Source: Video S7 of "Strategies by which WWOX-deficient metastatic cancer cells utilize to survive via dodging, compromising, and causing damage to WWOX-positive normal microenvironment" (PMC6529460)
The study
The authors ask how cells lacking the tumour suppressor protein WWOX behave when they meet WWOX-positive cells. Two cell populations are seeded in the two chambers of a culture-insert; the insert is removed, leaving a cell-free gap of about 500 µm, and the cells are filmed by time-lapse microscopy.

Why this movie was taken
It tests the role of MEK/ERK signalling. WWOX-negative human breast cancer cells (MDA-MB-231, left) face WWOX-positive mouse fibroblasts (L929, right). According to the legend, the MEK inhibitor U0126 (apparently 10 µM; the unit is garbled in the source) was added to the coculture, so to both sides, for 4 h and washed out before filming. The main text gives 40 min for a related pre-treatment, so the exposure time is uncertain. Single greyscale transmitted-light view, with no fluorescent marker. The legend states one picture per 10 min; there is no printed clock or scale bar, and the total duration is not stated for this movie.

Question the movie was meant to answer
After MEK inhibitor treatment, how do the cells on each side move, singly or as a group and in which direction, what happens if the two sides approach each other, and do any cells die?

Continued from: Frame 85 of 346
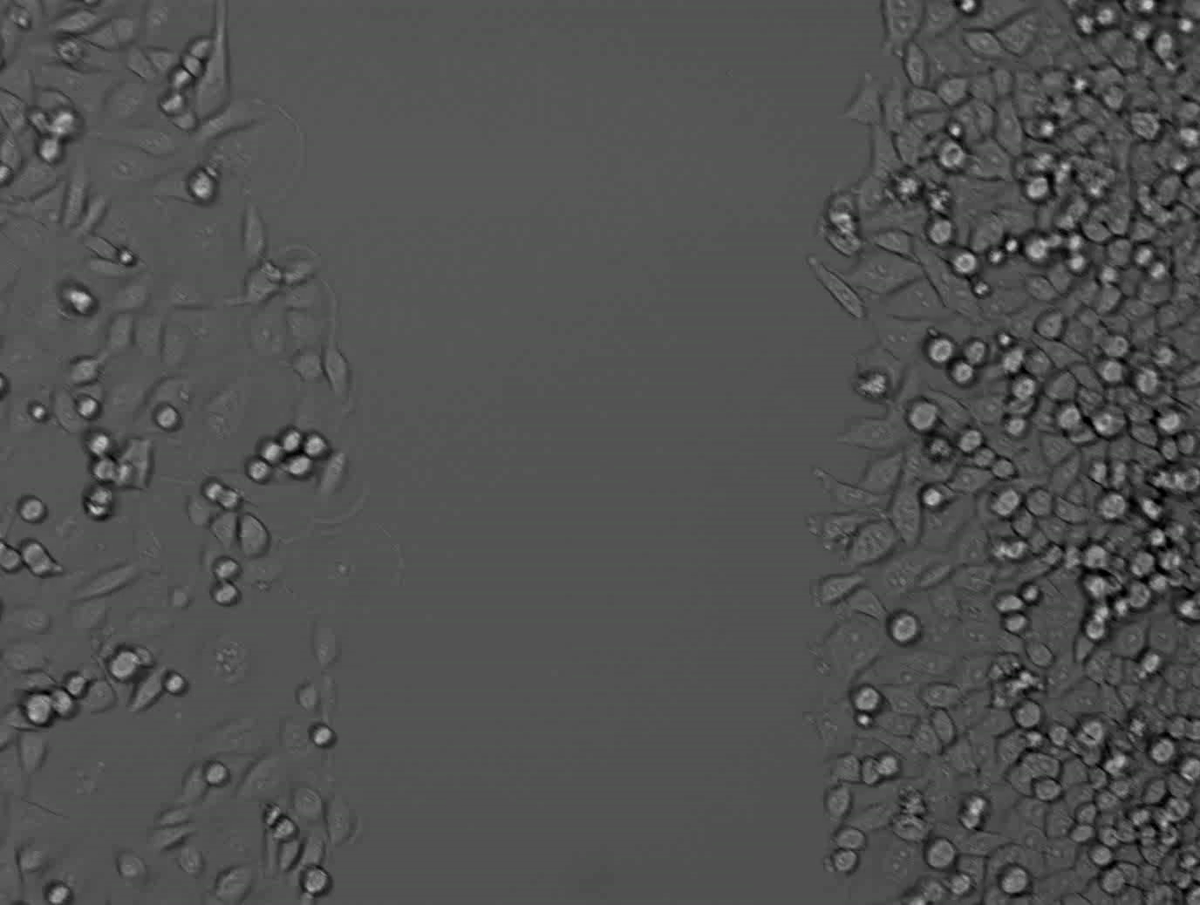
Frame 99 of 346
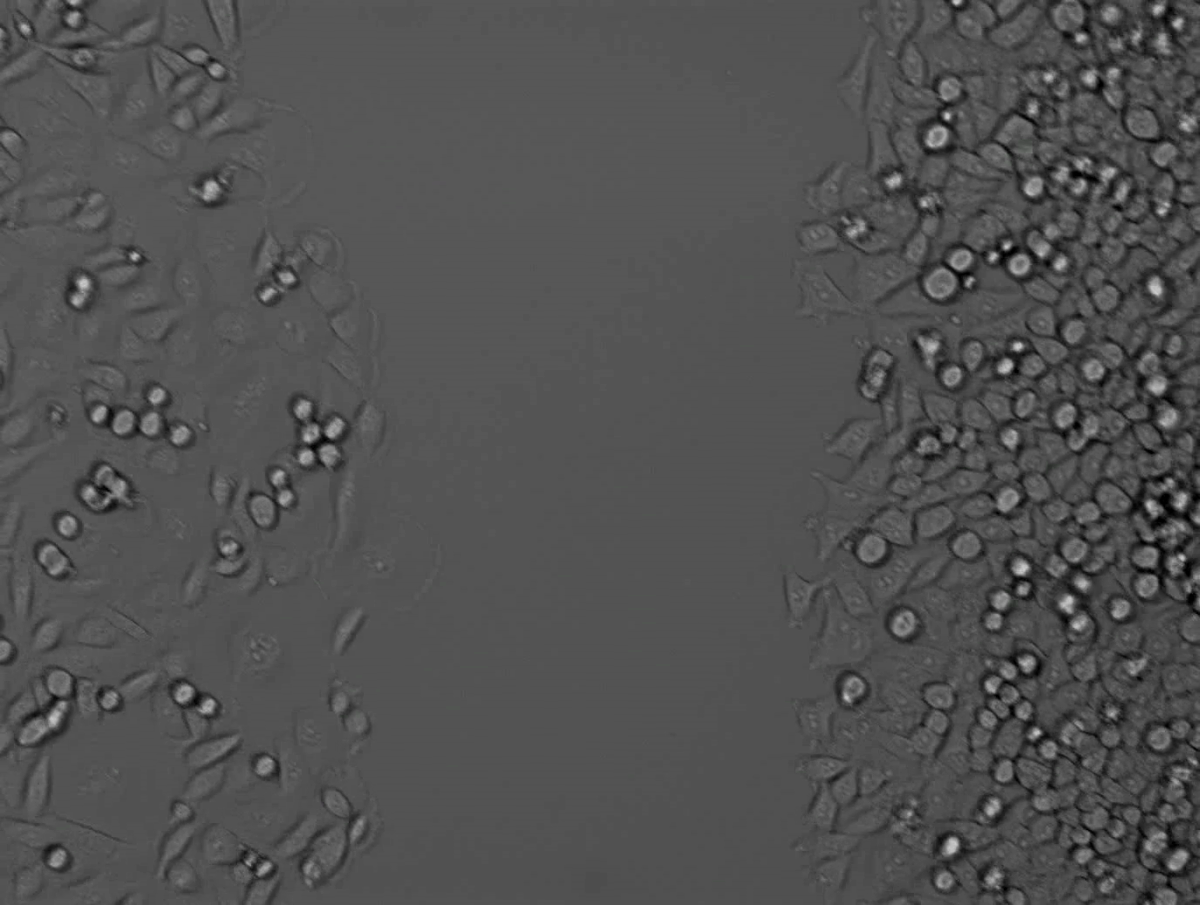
Both fronts now gain ground along most of their length. Over about 140 minutes the fibroblast edge advances roughly 10–15 µm, spindle and polygonal cells pushing forward with pointed processes while keeping contact with cells behind. One spindle cell at the upper edge spreads into a broad, many-cornered shape, consistent with new adhesions at several protrusions. Crowding and division behind may help; recovering ERK is possible but unmeasured.

Among the cancer cells the lead changes hands. The former leader elongates along the margin, and the neighbour with the broad lamella moves about 30 µm farther into the gap. The cells beside it advance in parallel, lined up along the margin, and the unspread cluster is carried forward too, perhaps attached to flat cells beneath. An upper-edge cancer cell rounds up and splits.

One round fibroblast divides and its daughters flatten within about an hour; a large spindle rounds up, probably for mitosis, while another cell stays round, undivided. Flat cells emerge around both lumpy edge bodies, one rounding up into a two-lobed form, so this debris probably lies on viable cells. The populations remain roughly 300 µm apart at their closest.

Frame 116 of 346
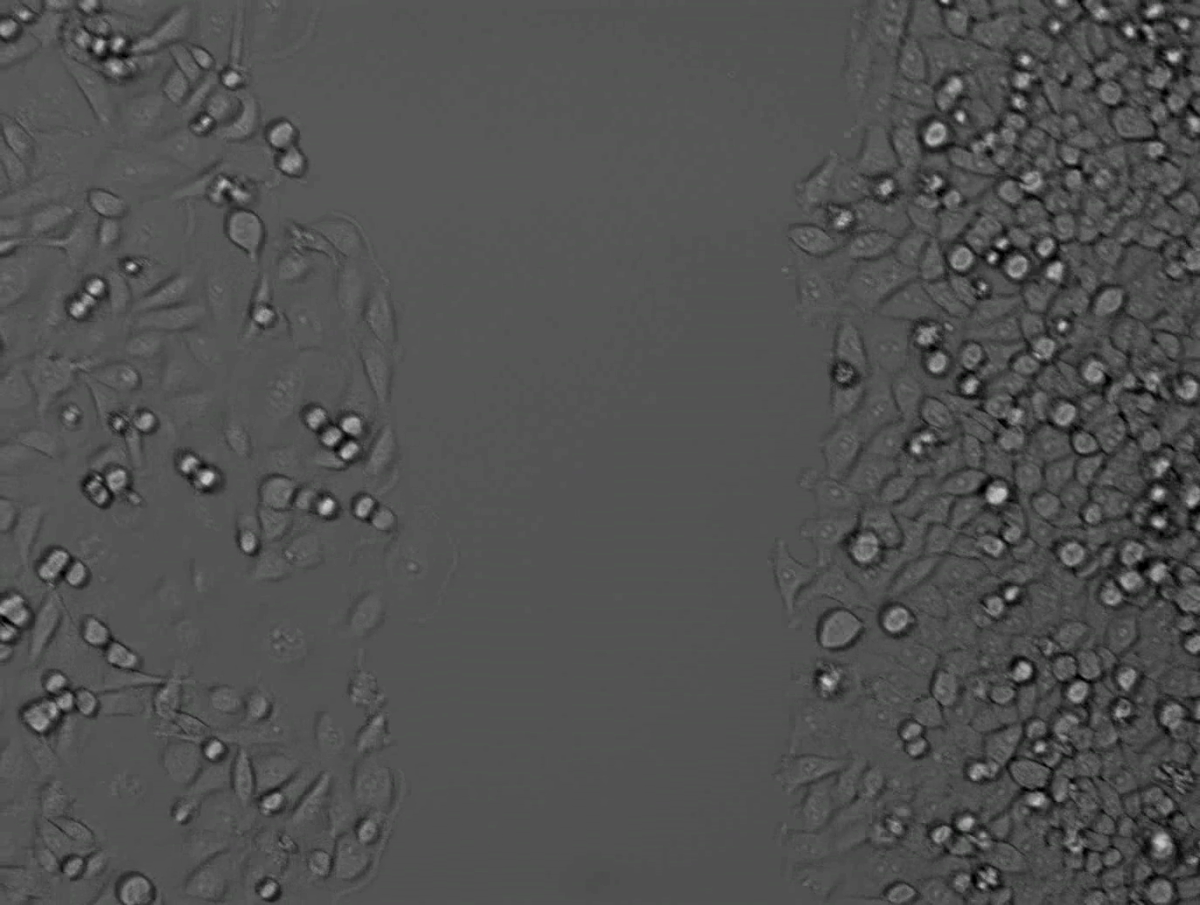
Division now occupies much of the cancer edge, yet the whole MDA-MB-231 margin still gains about 15–25 µm over 170 minutes. Two spread edge cells round up and become tight pairs, supporting mitosis; neither pair has fully flattened yet. A third rounds up but keeps a thin process, probably a retraction fibre. The leader's body catches up with its broad lamella, advancing about 20 µm. Lower down, an edge cell turns lumpy, through blebbing or early death.

The fibroblast edge gains only about 5 µm, staying in contact with cells behind. Two round fibroblasts split and their daughters seem to flatten, while a spread edge cell rounds up. Two others stay round throughout, one of them now for more than ten hours, far beyond normal mitosis, so arrest or poor adhesion is likely. Two more become lumpy without respreading, favouring apoptosis. The two-lobed edge cell spreads into a spindle carrying a dense remnant, supporting debris on viable cells. The gap remains about 260 µm at its narrowest, so these deaths precede contact.

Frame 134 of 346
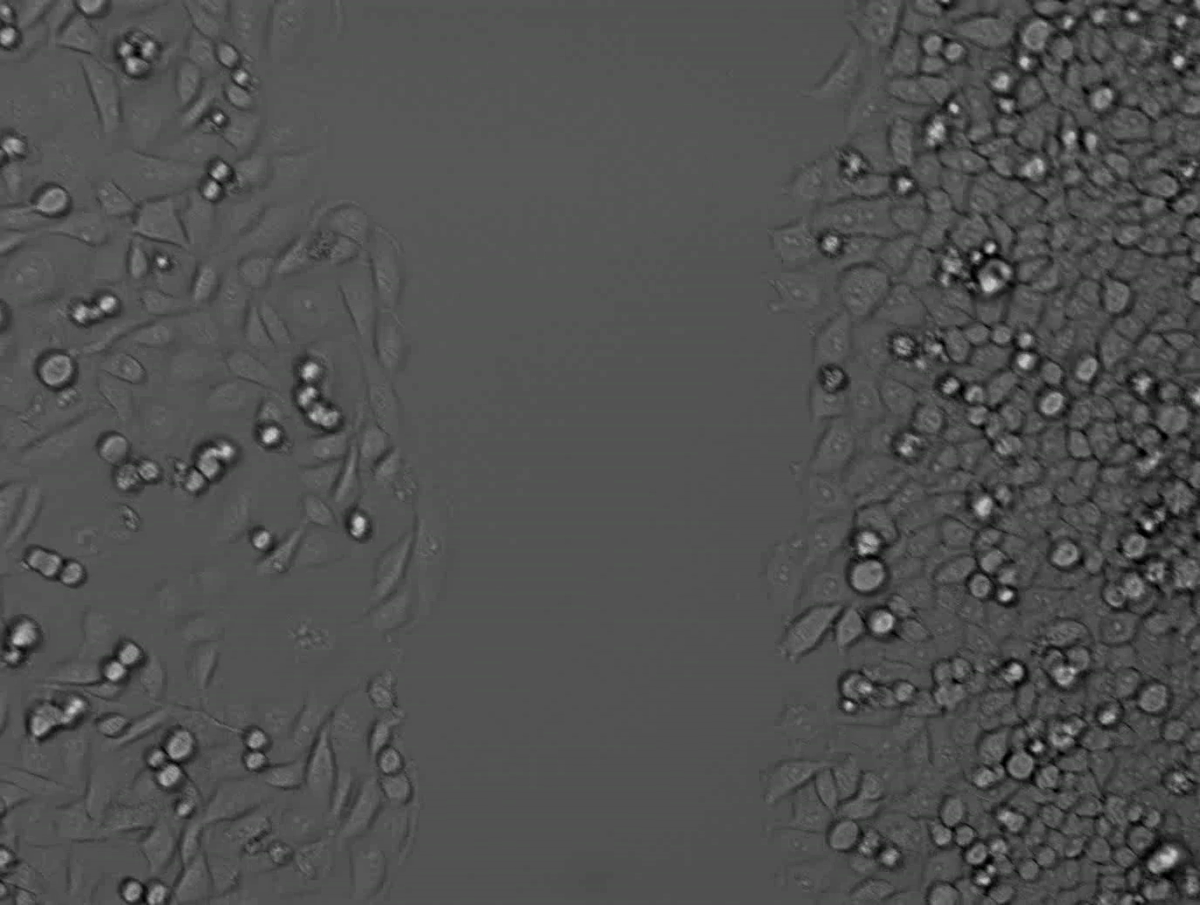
Mitosis is paying back into both edges as new spread cells, while the fronts close only about 20 µm between them. Over about 180 minutes the two tight MDA-MB-231 pairs flatten, supporting completed divisions. The cell with the thin process stays round for about an hour, splits, and its daughters begin to flatten. A lower-edge cell rounds and divides within about an hour. An unusually large cell stays round for over 90 minutes, then becomes about three bodies; multipolar division fits, but fragmentation is possible. The leader loses its broad crescent and now lies elongated along the margin, so its forward drive has stalled, perhaps through repolarisation or crowding by followers.

The fibroblast edge gains about 10 µm. Its large rounded edge cell divides and two daughters become spindles. Beside it, a spread cell rounds up beneath the long-rounded one, which shows as a bright body inside a clear rim; after about an hour the lower cell splits into two bodies flanking the bright one, so the rim was a mitotic cell, not a swelling death. Another lumpy cell breaks up, and a cluster of bright bodies appears deeper, favouring apoptosis. The gap remains around 250–260 µm at its narrowest.

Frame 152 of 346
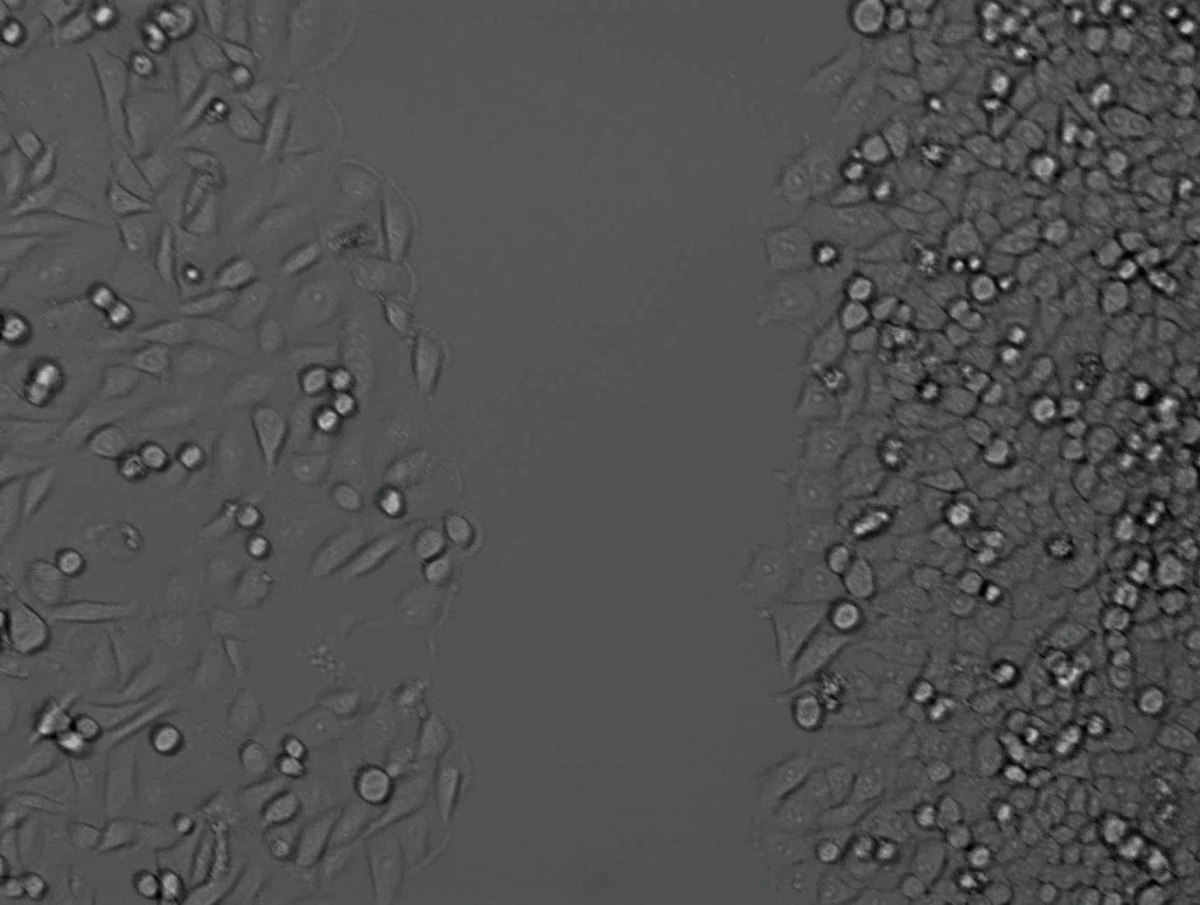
Both edges are closing the gap again, with division and crawling alternating from cell to cell. Over about 180 minutes the MDA-MB-231 margin gains roughly 20–30 µm. Cells beside the stalled leader regain thin crescent lamellae, so the stall was temporary. The foremost spread cell farther down rounds up, then gives way to two or three bodies within about 90 minutes; one already borders a thin lamella. Division there may be multipolar, or a neighbour may be included. A large lower-edge cell has just rounded.

The fibroblasts gain about 10 µm where spindle cells and broad flat cells spread forward. One edge cell rounds, then splits after about an hour; its daughters remain compact. A large rounded cell becomes lumpy, then yields two smooth bodies that start to spread, favouring division with transient blebbing. The long-rounded cell beside it persists, now for nearly 17 hours and through a neighbour's division beneath it, so arrest or failed adhesion is more likely than slow mitosis. The bright remnant above persists, favouring debris. About 225 µm still separates the populations.

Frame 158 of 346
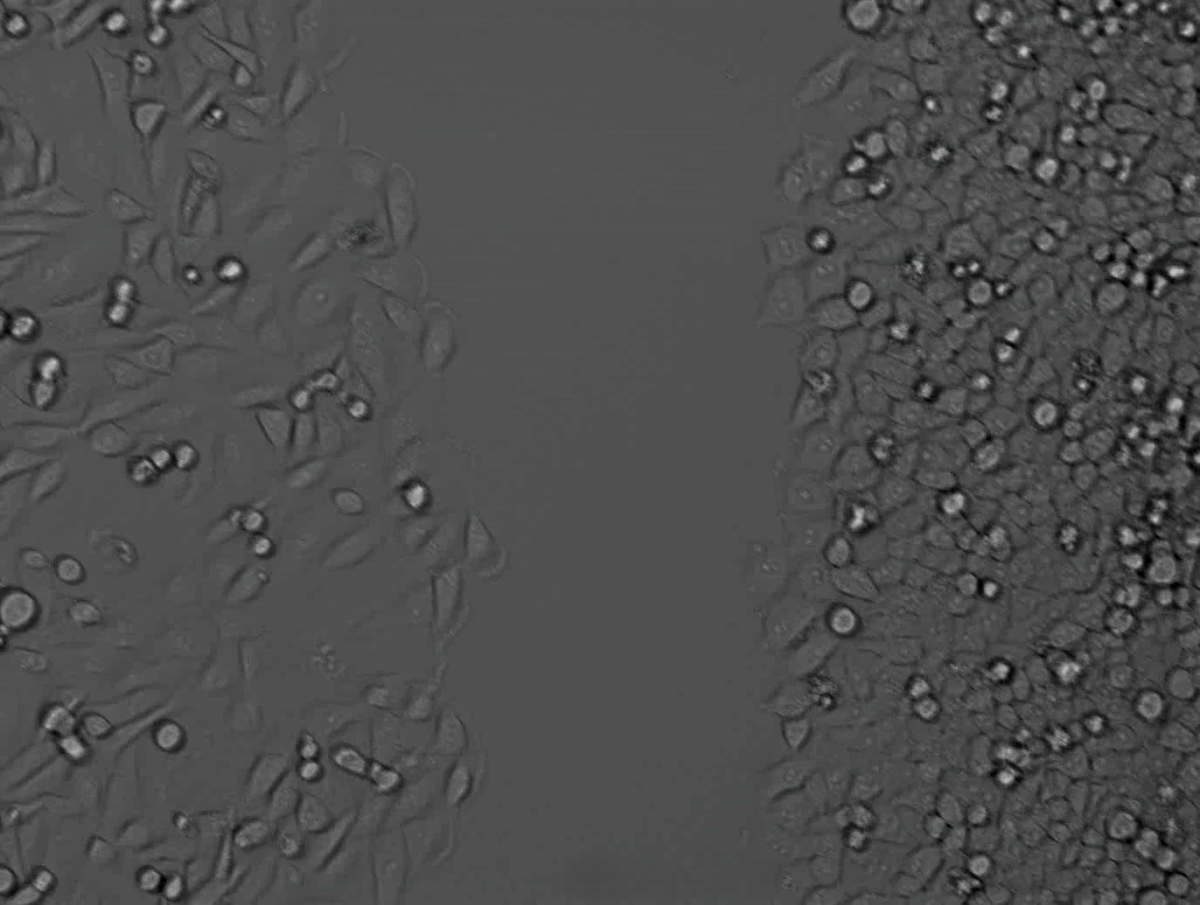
Cell division at the cancer edge now feeds directly into migration, while the fibroblasts mostly replace cells and gain only about 5 µm. Over about 60 minutes, the foremost MDA-MB-231 bodies left by the recent rounding flatten into spindles and triangles. One carries a curved lamella about 20–25 µm beyond the earlier margin, so newly spread cells can quickly re-form adhesions and repolarise. The large lower-edge cell stays round for about 40 minutes, elongates and splits into two linked bodies, supporting bipolar mitosis. Behind the margin, a tight cluster of four round cells loosens as some members extend processes, so at least part of it is viable.

At the lower fibroblast edge, a round cell divides within about 10 minutes and its daughters flatten over the next 50. In another pair, one flattens and one stays round. The long-rounded neighbour is still round after more than 17 hours, consistent with arrest or poor adhesion. A bright, lumpy cell shortens without respreading, possibly dying. Roughly 200 µm still separates the populations.

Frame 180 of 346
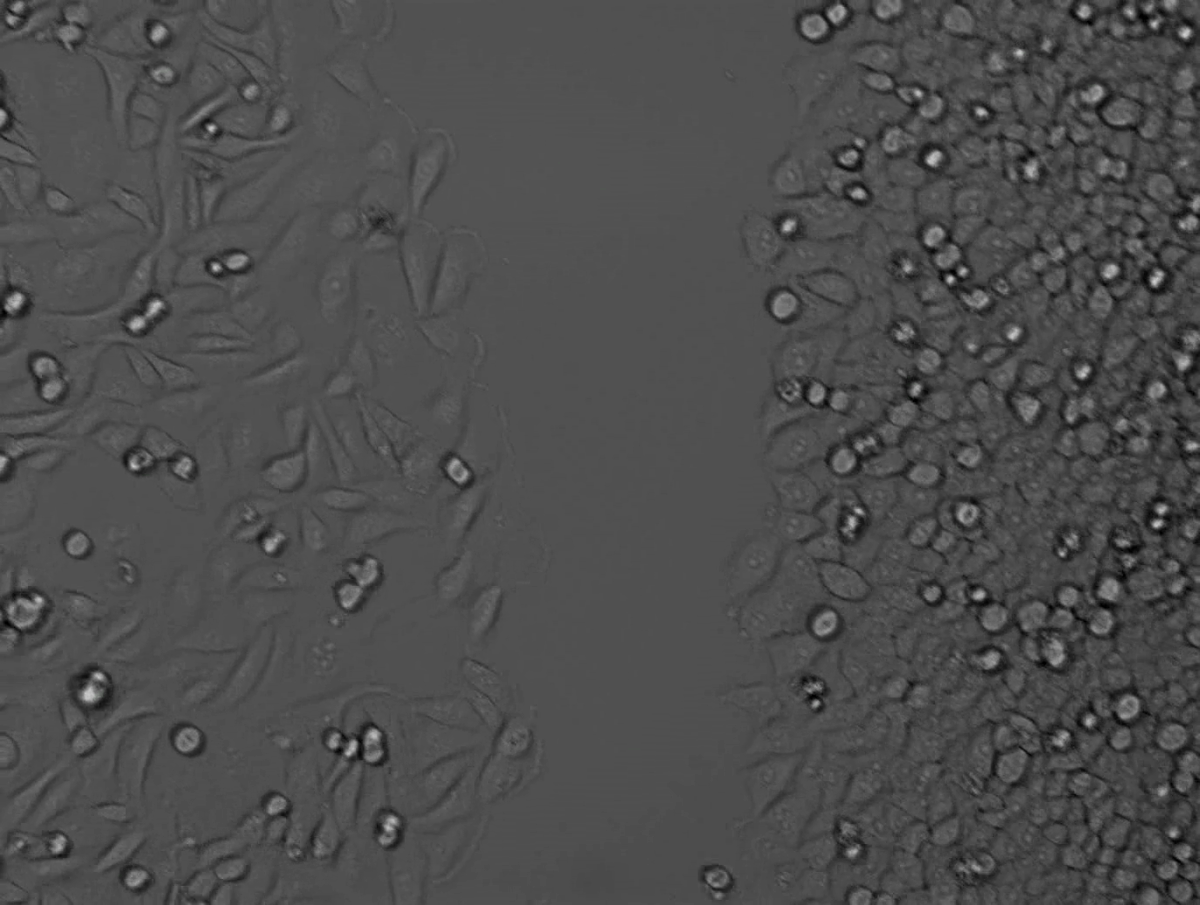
The cancer cells now supply most of the gap closure, moving as a loose front rather than a continuous sheet. Over about 220 minutes the whole MDA-MB-231 margin gains roughly 20–35 µm, nine-tenths of the moving cells near it heading into the gap, and several cells along it carry their own crescent lamella. The foremost position passes to a lower cell as the earlier leader elongates. Behind them, the loosening cluster of round cells flattens completely into spindles, confirming it was viable. Another cancer cell rounds up and splits within about two hours. The large round cell farthest back turns lumpy and never spreads, suggesting failed division or death. The two linked bodies I called bipolar mitosis remain unspread, which weakens that reading.

The fibroblasts gain about 10–15 µm with broad, flat protrusions. One rounds and divides within about 70 minutes; another, right at the edge, has just rounded. The long-rounded cell persists, now for about 21 hours, which rules out normal mitosis. A rounded, lumpy cell newly in the gap just off the fibroblast edge has little or no visible attachment yet; whether it will spread or die cannot be told. About 150 µm separates the populations at the narrowest point.

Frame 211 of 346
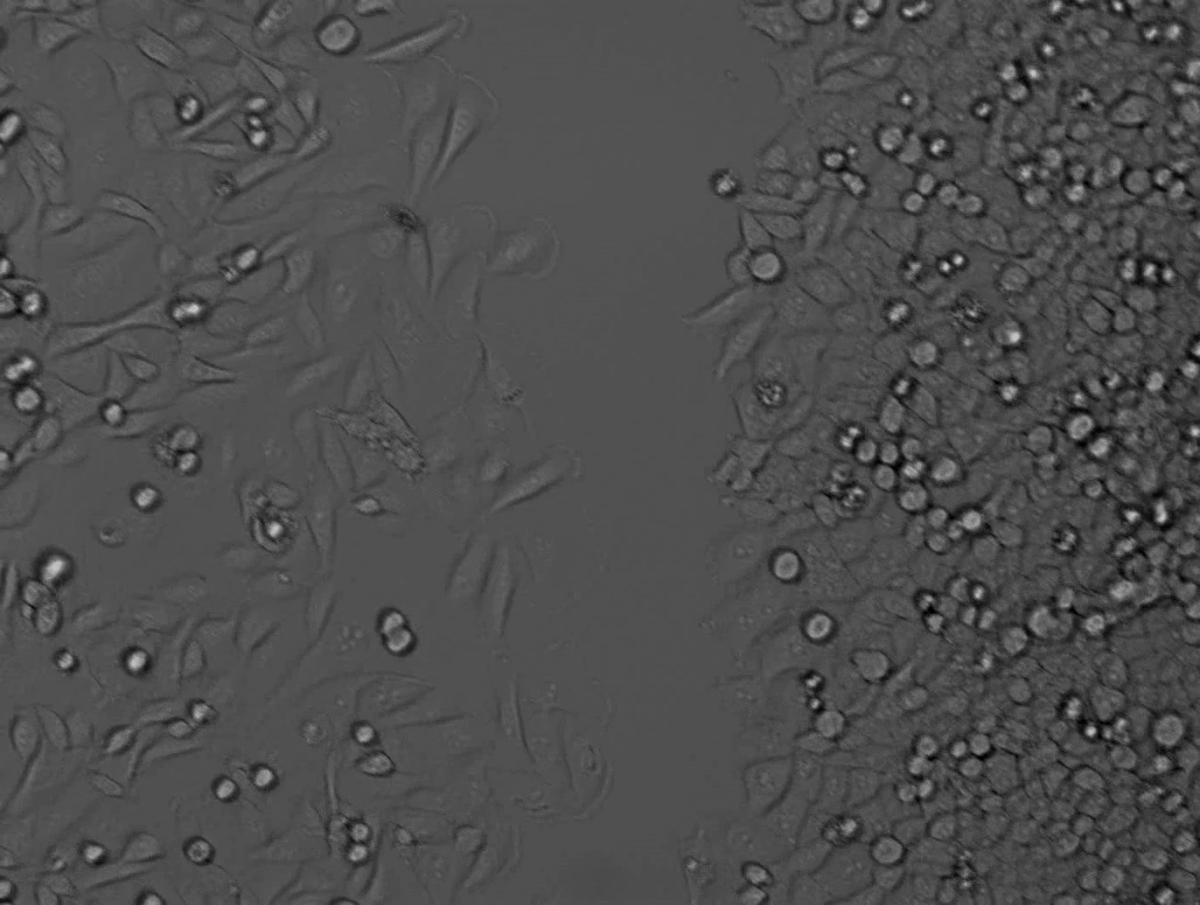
The cancer cells still drive most of the closure, but fibroblast division now puts some of the farthest-reaching cells at that edge. Over about 310 minutes MDA-MB-231 leaders advance roughly 40–60 µm, each behind its own crescent lamella but nearly all in the same direction. A compact cancer edge cell loses its round form within about 100 minutes, and a spindle lies there afterwards, suggesting respreading. One tight cancer pair behind the margin stays unspread, and another cell acquires a granular surface, from injury or adherent debris.

The fibroblast edge gains about 20 µm. The round fibroblast at the edge divides within about 50 minutes; its daughters flatten and apparently become the spindles reaching 30–40 µm into free space. Lower down, fibroblasts round up together; some flatten, while a lumpy cluster remains, consistent with death. The long-rounded cell persists, now over 26 hours. The lumpy cell in the gap attaches and spreads within about 40 minutes, so it was viable. Roughly 100 µm separates the closest cells, so contact has not caused these deaths.

